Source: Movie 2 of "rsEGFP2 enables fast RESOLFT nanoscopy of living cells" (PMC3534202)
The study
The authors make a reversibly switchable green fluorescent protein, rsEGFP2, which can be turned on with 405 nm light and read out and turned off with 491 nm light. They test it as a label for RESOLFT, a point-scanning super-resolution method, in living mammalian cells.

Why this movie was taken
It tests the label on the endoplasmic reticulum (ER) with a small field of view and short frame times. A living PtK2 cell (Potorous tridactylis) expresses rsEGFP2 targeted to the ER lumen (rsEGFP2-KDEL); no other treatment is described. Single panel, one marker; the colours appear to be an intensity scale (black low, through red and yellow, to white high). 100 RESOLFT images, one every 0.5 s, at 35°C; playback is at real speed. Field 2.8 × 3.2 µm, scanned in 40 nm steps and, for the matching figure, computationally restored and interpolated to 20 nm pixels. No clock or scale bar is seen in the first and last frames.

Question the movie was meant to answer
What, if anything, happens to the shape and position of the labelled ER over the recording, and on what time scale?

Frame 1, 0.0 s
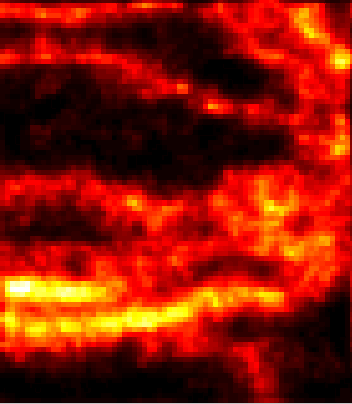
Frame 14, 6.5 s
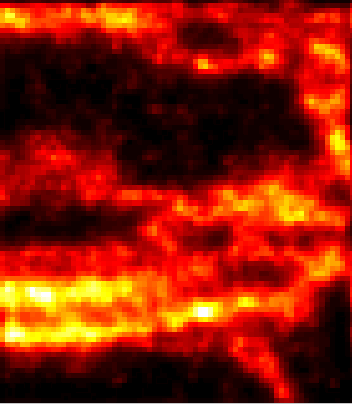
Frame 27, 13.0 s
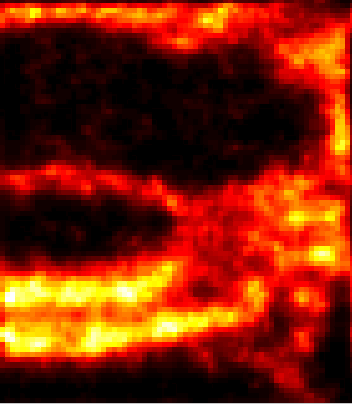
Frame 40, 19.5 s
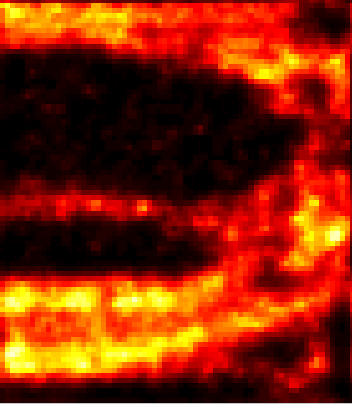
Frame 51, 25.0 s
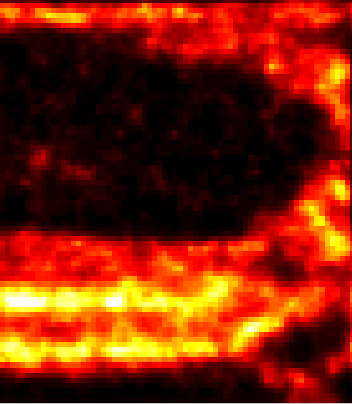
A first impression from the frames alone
The paired strands widen gradually for about 25 s before a label-free slit opens between them and lengthens toward the bridged end. Seen: the spacing grows from roughly 0.3-0.35 µm to about 0.45 µm by 26.5 s, while label still fills the space between the strands. A dim patch appears there at 28.0 s and an open slit by 29.5 s. The slit partly refills at 32.5 s, then persists and lengthens from about 0.9 to 1.6 µm. Most of the early widening comes from the outer strand, which moves about 0.3-0.4 µm over the movie, while its partner shows little net shift. This order, slow separation and then a reversible opening that becomes lasting, is not simply two tubules sliding apart. Inference: (a) a thin sheet is stretched until a hole forms and its bright edges retract into tubules; (b) an unlabelled elongated body such as a mitochondrial tip wedges in, since the slit is about 0.3 µm wide with a tapered end; (c) an ER sleeve around an organelle is cut at a changing depth. Conversion of sheets to tubules is established for the ER, but a sheet opening between two persistent rails at this time resolution would be worth documenting.

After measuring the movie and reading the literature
ER strip widens, later opens into a slit
In one living cell, once, two bright edges of a strip of endoplasmic reticulum drifted apart while the space between them stayed labelled, and several seconds later that space emptied into a long dark slit that lasted to the end of the movie; why it opened cannot be told.

The endoplasmic reticulum consists of sheets and tubules that change into each other. Does this movie catch a strip being stretched and then opening? It shows one such event, in one strip of one cell. Depth, organelles and repetition could not be tested.

What is seen: two bright rails in the left micrometre of the lower field start 0.31 µm apart and reach about 0.44 µm by 16-20 s, while label between them does not fall (381 to 376 by 24 s). Two tubules of the width seen late would leave 2-8% of peak in the middle, against 60-70% measured. From about 25 s the gap empties, to 68 units at 28-32 s and 15 by 40 s, and the rails end about 0.64 µm apart. The slit reaches about 1.6 µm in length. The first reader's order, lengths and moving outer rail therefore hold.

Several results narrow the story. Widening was not steady up to the opening: spacing peaked at 18-20 s and slipped back to about 0.40 µm by 22-25 s. Label then began to fall about two seconds before the rails moved farther apart. A simulation shows that losing the fill can itself add about 0.05 µm to the apparent spacing. At equal spacing the gap held more label early than late in two of three neighbouring bands, but hardly in the third, and with few late frames. The 'refill' at 32.5 s is two slightly brighter frames. Stretching to a breaking point is thus not supported.

Six of six columns across the first 0.7 µm reach half-loss within a second of each other, each over 6-10 s, and columns farther right follow later. This does not look like a sharp tip pushing in, though a narrow slit widening evenly could appear the same.

The cause is untested. In-plane opening of a sheet-like strip, with or without an organelle, is my choice at about 50%. It rests on the level label sum in the lower field, which moves from left to right, and on an outer rail that sharpens while the top strand does not. Labelled ER leaving the optical section is close behind, and the lead of label loss over rail movement fits it well. Display scaling is unknown, which weakens the label sum.

The paper reports only sub-second ER changes. Its Figure 3D shows the slit already open, without comment; Figure 2A and the Figure 3 supplements add nothing on it. The nearest paper opened, PMC6314542, documents small holes that appear and vanish in live ER sheets. What remains new is the timing of one larger opening. The other two movies carry no ER label, and the one other strip measured showed no such sequence.

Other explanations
1. Depth change: labelled ER above or below the gap left the optical section. About 40%. For: slow dimming in step over 0.7 µm with no sharp advancing tip; label loss before the rails move; another strand enters and leaves the dark area at 27-37 s. Against: no global focus shift, lower-field label sum level. Not excluded; the needed z-stack does not exist.
2. Unlabelled organelle, such as a mitochondrial tip, coming between the rails (about 28%, within the in-plane reading). For: slit 0.3-0.4 µm wide, tapered, lengthening from the left edge. Against: 6 of 6 left columns empty together and the label fades before the rails part; no organelle label.
3. A dense group of unresolved tubules spreading apart rather than a sheet: about 10%; resolution under 90 nm in raw keratin data does not rule it out.
4. Two tubules sliding apart with blur between: rejected for the early phase.
5. Bleaching, global drift, repeated frames: not supported. Per-frame display scaling cannot be excluded, but would not empty a gap beside bright rails.

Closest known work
Nearest opened: PMC6314542. Live STED of a luminal KDEL label in COS-7 cells shows nanoholes in ER sheets; about half of 24 tracked holes in 1 cell appeared or disappeared during the video. Same: luminal label, openings forming in sheet-like ER within seconds. Differs: those holes are below the diffraction limit and mobile; here one lasting slit about 0.4 by 1.6 µm between two rails. What is left as new: the timing in one event (widening with the gap filled, a stall, label loss, then further separation).
PMC11935122 (opened): long STED series counting ER tubes, sheets and gaps at 4.6 s per frame; notes that considerable dynamics are missed without 3D recording. No such ordered sequence in the passages read.
PMC8355327 and PMC5705721 (not opened): tubule dynamics and flexibility. PMC11245118 (not opened): ER-organelle contacts and actin.

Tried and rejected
Blur of two lines: rejected as the source of early mid-gap label. Stretch-to-threshold: not supported; spacing stalled or shrank before label loss, and matched-spacing differs in 2 of 3 bands only. Apparent-shift simulation: about 0.05 µm of the later separation may be optical. Second sequence in the top strip: none found; there a gap closes at 0-8 s and small gaps open at about 40 s with no filled widening phase, many frames giving no line pair. Global focus drift: top edge steady. First resampling duplicated one row, overstating late spacing by up to 0.04 µm; redone. Noisy 90% times replaced by sigmoid fits. Tip traces at high thresholds too jumpy for a speed. Reversible refill: small, not established. Control: the mid-gap measure reads near 20 in the open slit, and the plainly dark lens reads 10-38 early on.

